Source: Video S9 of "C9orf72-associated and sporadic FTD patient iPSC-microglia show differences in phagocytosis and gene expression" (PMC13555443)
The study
The authors make microglia from induced pluripotent stem cells (iMG) of healthy controls, frontotemporal dementia (FTD) patients carrying the C9orf72 repeat expansion, and sporadic FTD patients without it, and compare their pathology, function and gene expression.

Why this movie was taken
It is part of a phagocytosis assay run on each line with and without prior serum starvation. This file most likely shows line Ftd_2 (sporadic patient), not starved. Cells in monoculture received zymosan-coupled pH-sensitive (pHrodo) particles in serum-free medium. Single panel: brightfield in grey, particle fluorescence in red/orange; the dye is brighter at acidic pH, so it reports particles in acidic compartments. IncuCyte S3, 20x objective, one image every 30 min; printed clock 0 to 7 h. Scale bar 200 µm; field 0.53 x 0.40 mm.

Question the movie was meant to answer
Do these cells take up the particles, over what time, and does the appearance of the cells change during the assay?

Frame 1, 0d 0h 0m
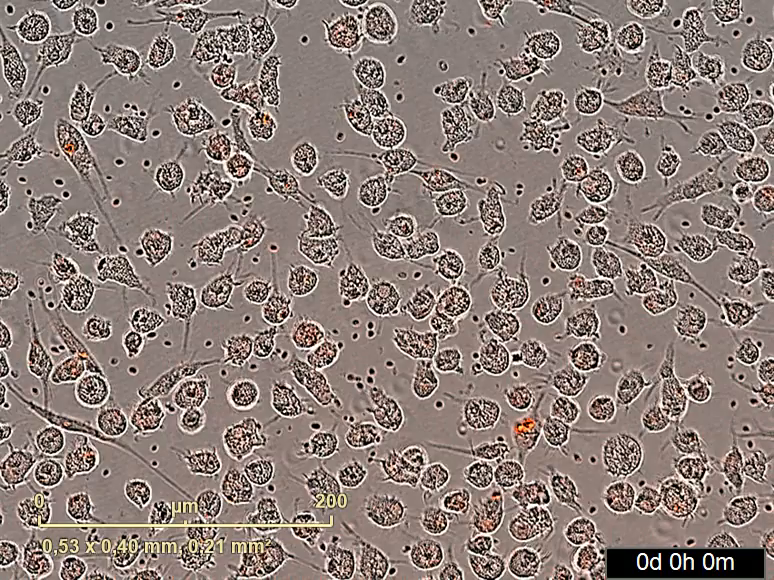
These are human iPSC-derived microglia, the brain's resident phagocytes, grown here without neurons and probably from a sporadic FTD patient. They are being offered zymosan, fragments of yeast cell wall. In macrophages and microglia, receptors such as Dectin-1 and TLR2 recognise zymosan, and Dectin-1 in particular drives actin to wrap membrane around the particle. The sealed phagosome then fuses with endosomes and lysosomes while the V-ATPase pumps in protons. pHrodo brightens as pH falls, so the signal reports uptake plus acidification, not binding alone.

At clock zero few particles have reached the cells. Sparse dark ovoid bodies of a few micrometres, probably zymosan, lie free between cells or against their edges, nearly all without signal, as expected at neutral pH; much of the dose may still hang in the medium above. Most cells show at most faint specks, a few hold a small bright spot, and one holds a bright cluster. These early signals could be particles engulfed before the first scan, or autofluorescent lysosomal material; one frame cannot separate them.

The population is mixed: most cells are rounded and granular, many with short spiky protrusions, while a minority are spindle-shaped with long thin processes that may contact particles at a distance. This sets the baseline for judging uptake and any change in shape.

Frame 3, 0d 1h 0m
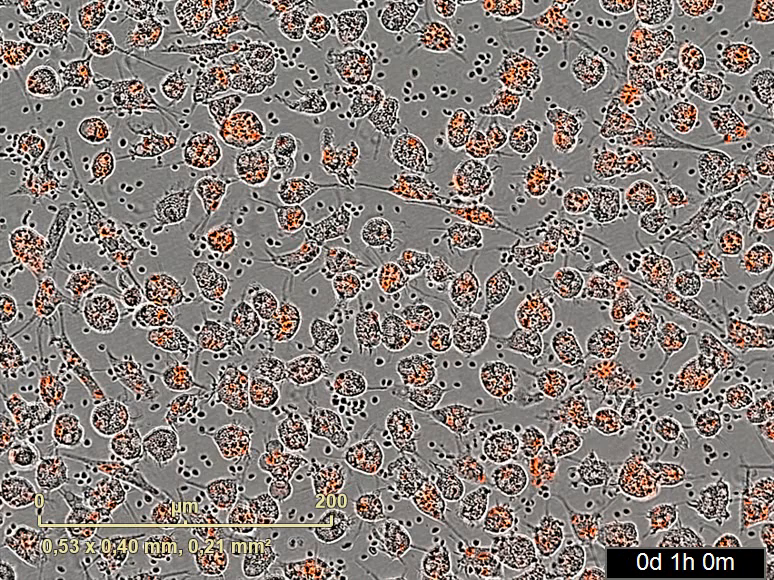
The microglia have begun engulfing zymosan and acidifying it. By 30 minutes many cells carry bright pHrodo spots, and by 1 h most do, usually as several separate puncta within one cell body; the labelled share of the field climbs from 0.2% to about 3.5% and then 5.7%. This is far more than the sparse starting signal, so autofluorescence cannot explain the rise. The speed fits other macrophages, where sealed phagosomes acidify within minutes to tens of minutes.

Supply also changed: free particles become far more numerous by 30 minutes, so most were probably still sinking through the medium at clock zero. Settling therefore probably helps set the early uptake rate. By 1 h fewer lie in the open spaces than at 30 minutes, and many are collected against cells, still dark and thus probably bound or not yet acidified, so clearance has already started.

Rounded and spindle-shaped cells both hold signal, but some cells remain nearly dark, perhaps through differences in receptors, particle contact or acidification. The mix of rounded, spiky and elongated cells persists, with no clear population-wide shape change yet.

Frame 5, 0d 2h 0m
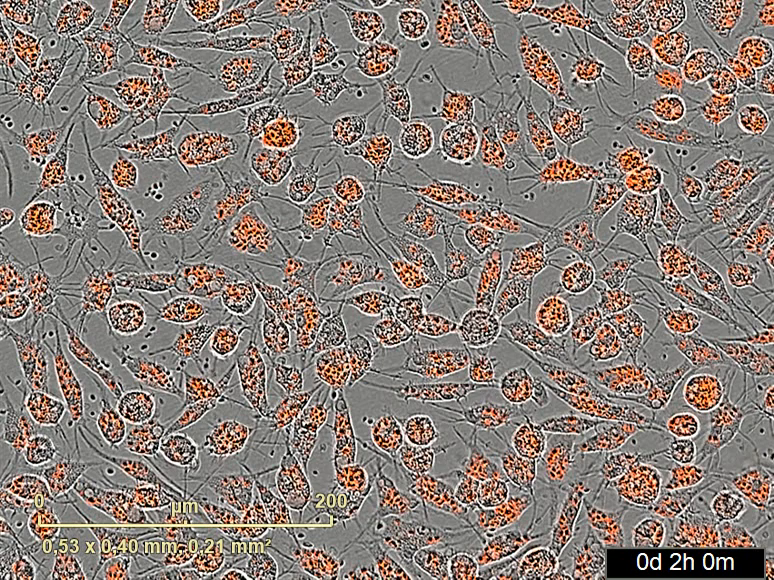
The microglia have cleared most of the zymosan they were offered and are now changing shape. Free particles fall sharply between 1 h and 1.5 h, including the clusters held against cells, and by 2 h only scattered ones and a few small groups remain. Over the same time pHrodo signal spreads through most cell bodies, with the labelled share of the field rising from about 6% to 14%, so the particles have mainly been engulfed and acidified, not just displaced. Several cells that were weakly labelled at 1 h now probably hold signal too, so part of the earlier difference was delay. Particle supply, not engulfment capacity, probably limits further uptake from here.

The shape change starts while clearance is still under way: fine processes are already clearly more extensive by 1.5 h, and some loaded cells lie flatter. By 2 h many have become flattened spindles with long, thin processes, while others stay round. Zymosan signalling through Dectin-1 and Syk to actin and integrins could drive this spreading, or actin may be freed once cups close. Recovery from handling or the serum-free medium could do the same; without a particle-free control, this movie cannot separate them.

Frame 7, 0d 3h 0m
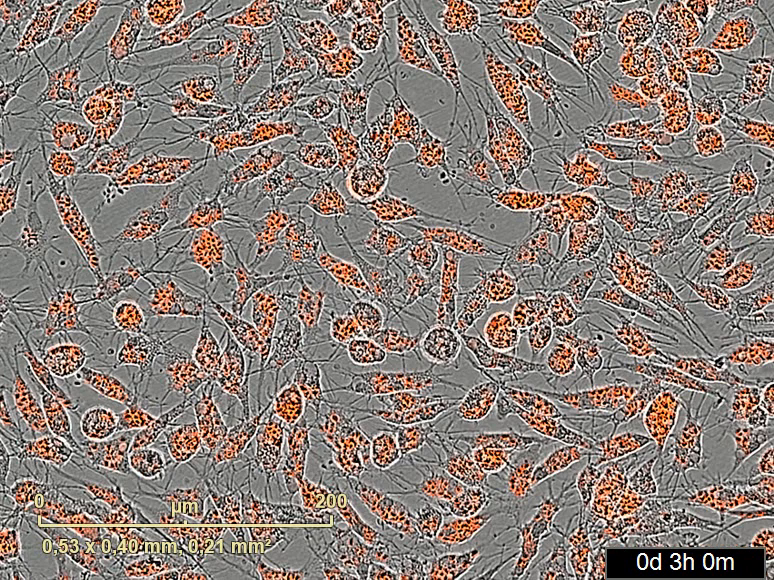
The microglia have largely shifted from engulfing zymosan to holding it in acidic compartments while they spread. Few free particles remain, and the labelled area grows only by about an eighth after more than doubling in the hour before, as expected if supply is nearly exhausted and late phagosomes are still acidifying. Zymosan is regarded as an indigestible β-glucan (PMC7889676), so the cargo probably stays in phagolysosomes.

Late uptake can be followed in places. A flat, star-shaped cell carries several dark particles over its body at 2 and 2.5 h without signal, then shows faint pHrodo around them by 3 h, so acidification trails capture there by at least 30 min; whether the particles were sealed inside or still on the surface meanwhile is not resolved. A small group in a gap stays dark for the whole hour, but by 3 h it lies roughly 20 µm away, gathered against a long loaded cell, perhaps drawn in by a process. Delay therefore explains some of the dim cells, but one large round cell stays almost unlabelled throughout.

Shape change continues gradually: more cells flatten, and fine processes form an overlapping mesh. Some may be actin-driven protrusions and others retraction fibres left by moving cells. Rounded cells persist, many in clusters, still full of signal, so a heavy load does not dictate shape.

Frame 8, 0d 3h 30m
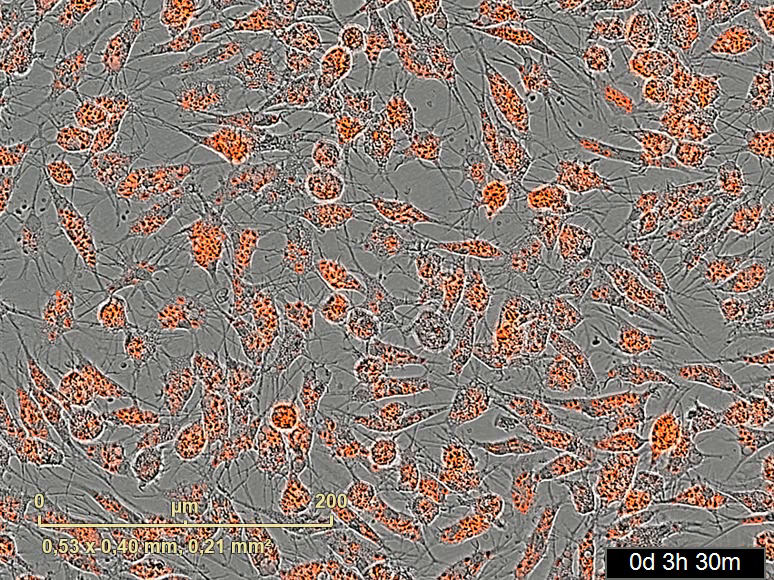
The microglia keep their acidified zymosan while the cell layer rearranges around it. pHrodo signal stays about level and punctate in most cells, as expected when little cargo is entering and phagolysosomes hold their pH.

The clearest change is in a cluster of heavily loaded round cells right of centre. They lose their sharp, rounded outlines and flatten into a patch with indistinct borders, keeping their signal. They are probably spreading over each other and the substrate as adhesions form; fusion cannot be judged here. Spreading is not one-way, though: one elongated, loaded cell near that cluster has probably shortened into a compact body with a small tail and moved away from its neighbour. A full load therefore does not prevent actin remodelling or migration.

The large, poorly labelled round cell also flattens but remains nearly dark, so spreading does not require visible acidified cargo. A lone dark body, probably zymosan, stays unengulfed close to extended processes, suggesting that proximity alone does not guarantee capture.

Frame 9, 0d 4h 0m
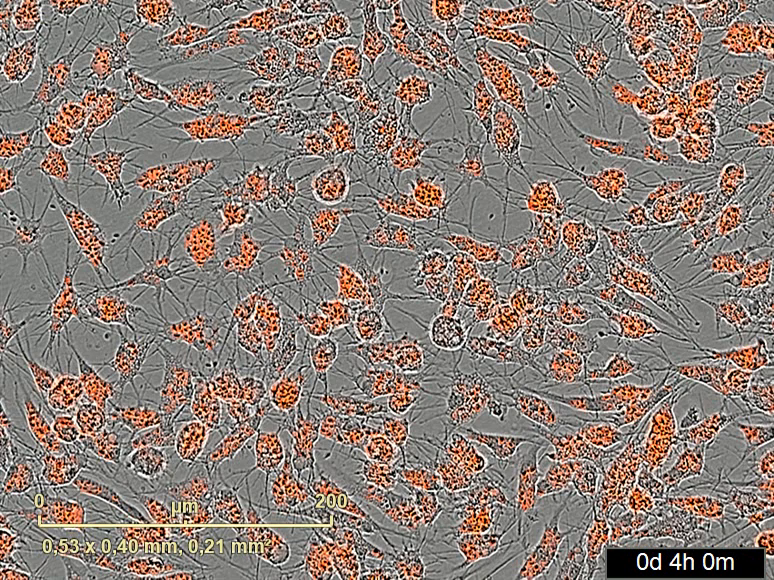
The microglia keep their acidified cargo while many of them continue to move and change shape, now in both directions. pHrodo stays broadly level and punctate, and few free particles remain, so this interval shows retention rather than a new wave of uptake.

The flattened patch right of centre resolves again into separate, rounded, loaded cells. That argues against lasting fusion and suggests its spreading was temporary. The large, poorly labelled cell beside it also rounds up again with a sharp edge, so my earlier note made its flattening sound too settled; part of that change may have been focus. Both fit reversible adhesion and actomyosin contraction.

The compact, heavily loaded cell that left its neighbour has probably travelled about 45 µm and now sits against an elongated cell, though a 30-minute gap makes its identity uncertain. If so, it moved at about 1.5 µm/min, so a full load did not stop migration. Fine processes persist throughout, even around compact bodies.

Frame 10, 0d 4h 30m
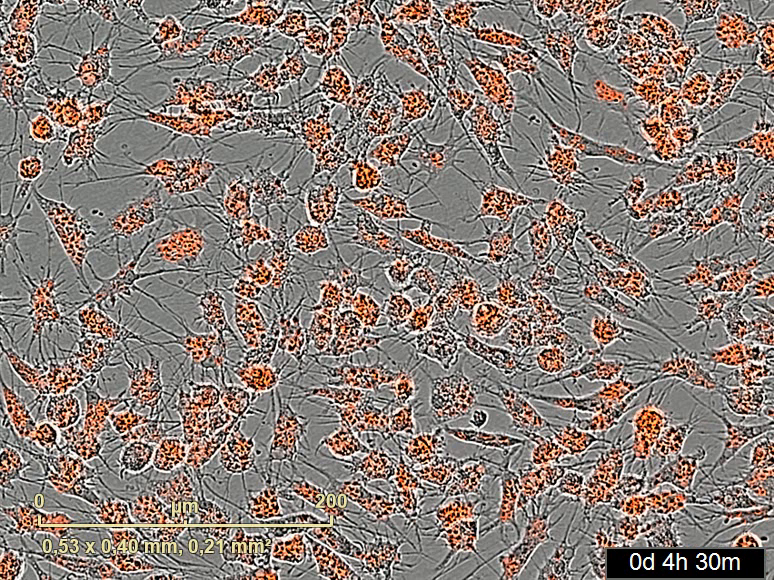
The microglia continue to hold their acidified zymosan while they crawl, regroup and change shape. pHrodo stays punctate and broadly level, and few free particles remain, so movement redistributes loaded cells rather than bringing in much new cargo.

Several loaded cells left of centre, separate or loosely touching at 4 h, draw into a compact group whose internal borders remain partly visible, which favours contact over fusion. Local chemoattractants, adhesion or chance collisions could each bring them together. Just to the left, a broad, ring-like loaded body gives way to an elongated profile, either one cell reshaping or overlapping cells separating; the 30-minute gap hides which.

The large, poorly labelled cell near the centre probably loses its sharp round edge again and becomes flat and spiky, still nearly dark. Its repeated switching fits reversible adhesion and actomyosin contraction, although focus may contribute. Fine processes persist around both rounded and elongated cells, so the population shows no uniform shift in shape.

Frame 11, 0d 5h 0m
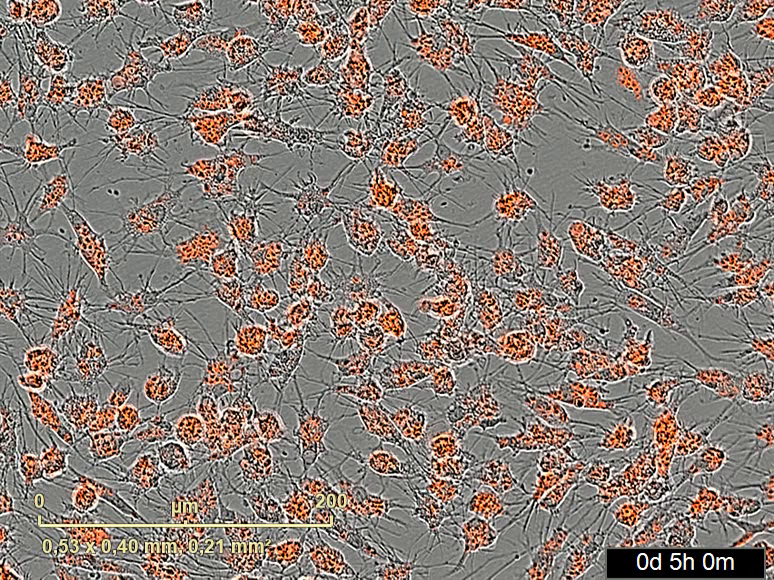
The microglia hold their acidified zymosan while individual cells keep exchanging neighbours. pHrodo stays punctate and broadly level, and the few remaining dark free particles suggest that supply still limits uptake.

The clearest rearrangement is right of centre. A heavily loaded compact cell that touched an elongated cell at 4.5 h now stands apart from it, so that contact was brief. The elongated cell looks shorter, with thin processes behind it, probably from pulling in one end. Just below, a loaded cell with a smooth, blunt end now lies along the bundle of parallel spindles; internal borders remain partly visible, favouring alignment over fusion. Following a shared adhesive track or a local chemoattractant could each produce this.

The layer is also starting to open: areas free of both cells and fine processes roughly double, from about 1.4% to 3% of the field, as expected if cell bodies contract or draw together. The whole field shifts by about 17 µm in this interval, so only relative movement counts. The large, poorly labelled cell near the centre probably stays flat and nearly dark, so its weak labelling outlasts its shape changes.

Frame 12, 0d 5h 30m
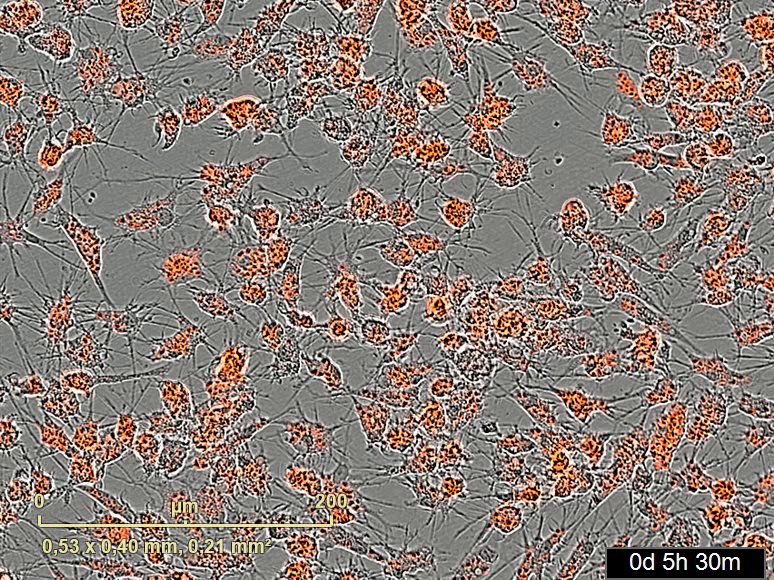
The microglia keep their acidified zymosan while cell groups continue to reorganise. pHrodo stays punctate and broadly level, and only a few dark free bodies remain, so retention still dominates over new uptake.

Left of centre, a compact cluster of mostly round, loaded cells gives way to a looser, elongated column, with the brightest cell at its end. Cell borders remain partly visible, favouring changing contacts over fusion. A weakly labelled round cell beside the cluster stays weakly labelled as its smooth edge becomes irregular and spiky, so this behaviour is not confined to the nearly dark cell near the centre.

Shape also changes in single cells: a loaded cell above the cluster probably reorients its long axis, and a compact cell farther left now carries a thick process about 50 µm long. That process could be a new protrusion or a tail left by migration. Under these opposing local changes the layer as a whole keeps opening: space free of cells and processes rises from about 3% to 5% of the field, most plainly in a gap right of centre. Contraction of cell bodies or gathering into groups would each do this.

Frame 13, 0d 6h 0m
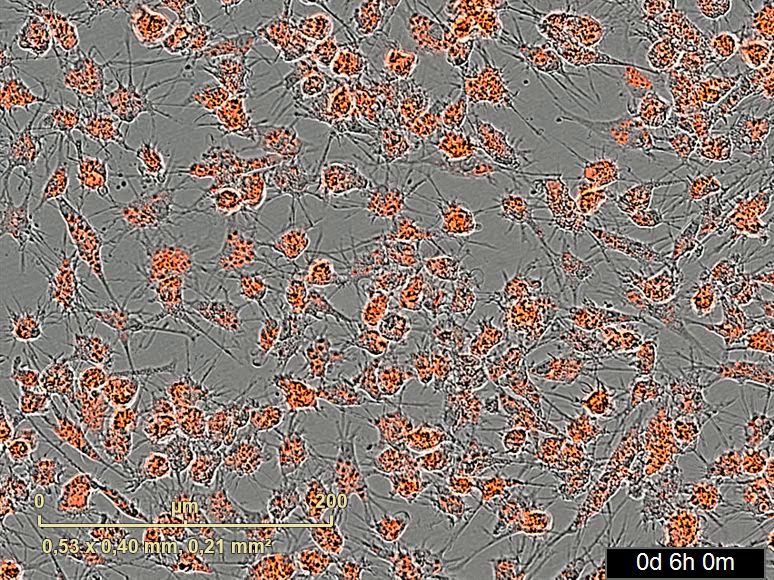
The microglia keep their acidified zymosan while they break old contacts and form new ones. pHrodo stays punctate and broadly level, with few dark free bodies, so there is still no sign of a second wave of uptake.

Left of centre, the elongated column collapses into a compact group of separate, rounded loaded cells, so that arrangement was transient. Its brightest cell may be the spiky, heavily loaded one now touching a spindle to the right, roughly 45 µm away, but the 30-minute gap leaves its identity uncertain. Above, a touching trio disperses: one cell probably becomes flat and irregular while another stays compact, which argues against fusion.

Farther left, a loaded cell has joined a flat neighbour, and long thin processes stretch behind it, probably retraction fibres from migration. The roughly 50 µm process noted earlier stays in place without a body advancing along it, slightly favouring a retained tail.

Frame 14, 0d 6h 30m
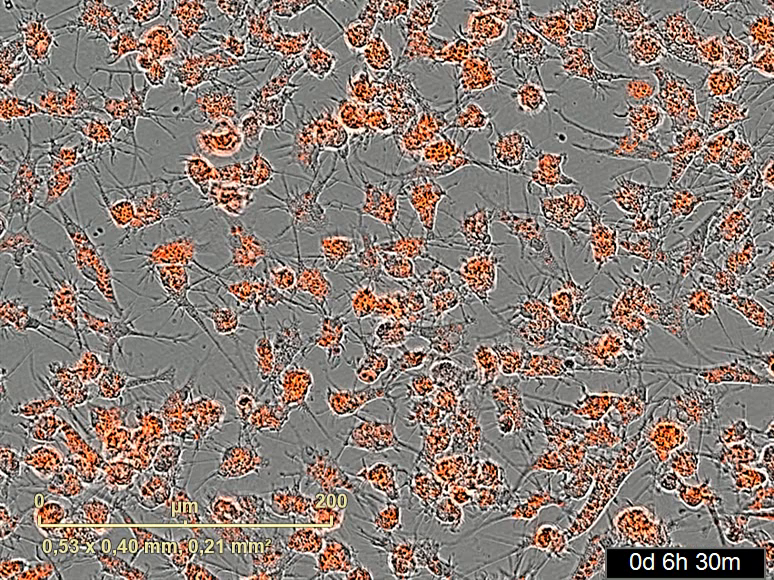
The microglia keep their acidified zymosan while individual cells alternate between spreading and rounding, with the clearest changes toward rounding. pHrodo stays punctate and broadly level, and a few dark bodies remain free, so retention continues.

Left of centre, a loaded group that was partly flat and irregular now contains four sharply rounded, touching cells, whose blurred bright edges suggest that they rise off the substrate. Below them, the heavily loaded spiky cell has separated from the spindle it touched and has a smoother, rounder edge, while the spindle tapers into a tail. Lower right, an elongated loaded patch gives way to a sharply rounded cell. In the other direction, two round, loaded cells near the centre probably become angular and wedge-shaped. Local shifts between adhesion and actomyosin contraction could produce both.

Farther left, the lower cell of the joined pair tapers into the long processes behind it. That suggests they are still anchored and under tension, so my earlier label of retraction fibres may be too narrow. A weakly labelled star-shaped cell nearby keeps its form, so shape turnover varies between cells.

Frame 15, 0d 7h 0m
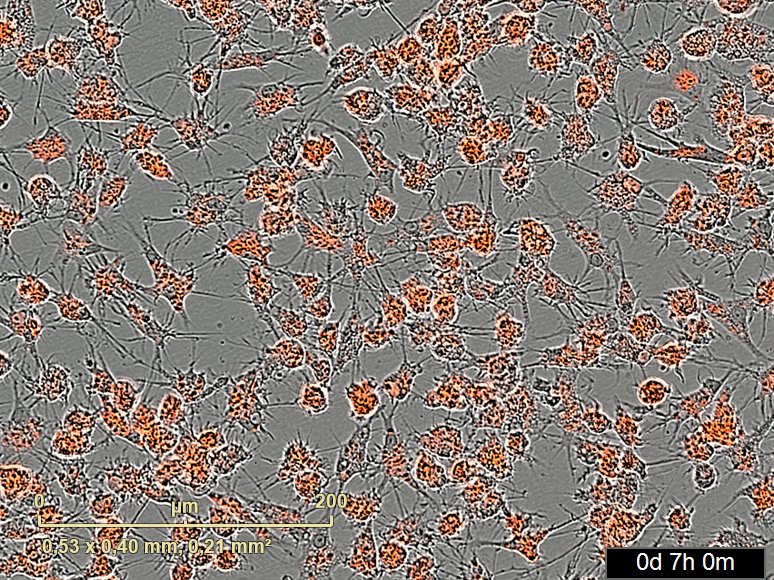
The microglia end the assay still holding acidified zymosan while their contacts and shapes keep changing. pHrodo stays punctate and broadly level, and a few dark bodies remain outside cells, so there is no late wave of uptake and no widespread loss of signal. Because the whole field shifts by roughly 44 µm, only changes relative to neighbouring cells count.

Left of centre, four loaded, sharply rounded cells stay together but flatten into an irregular column with fainter borders, probably by renewed adhesion; earlier groups separated again, so this is not evidence of fusion. Nearby, a compact loaded pair probably gives way to a curved spindle with a long process and a separate spiky cell. The weakly labelled star-shaped cell farther left keeps its form.

Across the movie, most visible uptake occurs within 2 h. Spreading and fine processes follow from about 1.5 h, and from 5 h the layer opens wider gaps while rounded cells persist. Without a particle-free control, zymosan cannot be named as the cause of these shape changes.

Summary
Human iPSC-derived microglia engulf zymosan by wrapping it in actin-driven membrane, then acidify the phagosome, which brightens pHrodo. At 0 h most cells are rounded, short-spiked and nearly dark, and few particles have reached them. Particle density peaks near 0.5 h, when bright puncta appear in many cells; by 1 h most hold signal. Free particles are already thinning at 1 h, fall sharply by 1.5 h, and only scattered ones remain by 2 h, so supply probably limits later uptake. The labelled share of the field rises from 0.2% to about 14% by 2 h, then stays near 15–18% from 3 h, showing that cargo is held in acidic compartments.

Shape change starts after uptake begins and overlaps clearance: fine processes extend by 1.5 h, and many cells are flattened spindles by 2–3 h. From 5 h the layer slowly opens. Areas free of cells and processes grow from about 1% of the field (2.5–4.5 h) to about 5–6% (5.5–7 h), and elongated labelled bodies fall from roughly a quarter (2.5–3 h) to about 15% (6–7 h), though noisily. Loaded cells still move and exchange neighbours, so cargo does not halt actin and adhesion turnover.

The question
The movie answers the uptake question clearly for this field, although identification of the line and starvation state is only probable. Most cells take up particles: 0 h is nearly dark, 0.5–1 h shows the rise, 1–2 h shows most clearance, and 3–7 h shows retention. Because pHrodo reports engulfment plus acidification, and images are 30 min apart, the exact moment of engulfment is not resolved; in one flat cell, captured particles stay dark for at least 30 min before faint signal appears.

Appearance also changes: rounded at 0 h, spread and spindle-shaped by 2–3 h, then gradually more compact, spiky and gathered from about 5 h. The cause is not answered, since particle-free and serum controls are absent. Two other movies of the assay show the same order of uptake before process growth, but their cells also received particles. Nor can one line show a disease effect.

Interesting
1. Cells spread, then apparently contract while keeping fine processes. The cell layout persists best between scans at 2–3.5 h and less well from 5 h, which fits firm adhesion followed by more movement or contraction. Spreading may follow Dectin-1/Syk signalling, and later contraction may reflect activation, serum lack or stress. I am fairly sure of the spreading and the wider gaps, moderately sure of the contraction. Test: segment cell shape with particle-free and serum controls, adding Syk or ROCK inhibitors and a viability dye.

2. A few cells stay nearly dark among loaded neighbours, including a large one that probably switches between round and flat, whereas a flat star-shaped cell merely labels late. Persistent dark cells may lack receptors, bind few particles or acidify poorly. The variation is clear, but single-cell tracking is uncertain. Test: a pH-insensitive particle label beside pHrodo, with Dectin-1 staining and LysoTracker.

3. The signal plateau need not mean exhausted supply everywhere: in another movie of the assay it also levels off by about 3 h while dark particle groups still lie in gaps. Limited reach or a full cell could do this too. Test: add a second particle dose in a different label after 3 h.

4. Loaded cells form groups that separate again within 30–60 min. Local chemoattractants, adhesion or chance could bring them together. I am confident that some groups are transient, and lasting fusion is unlikely in those. Test: 2-min imaging with membrane and nuclear labels, chemokine or P2Y12 blockade, and comparison with randomised tracks.

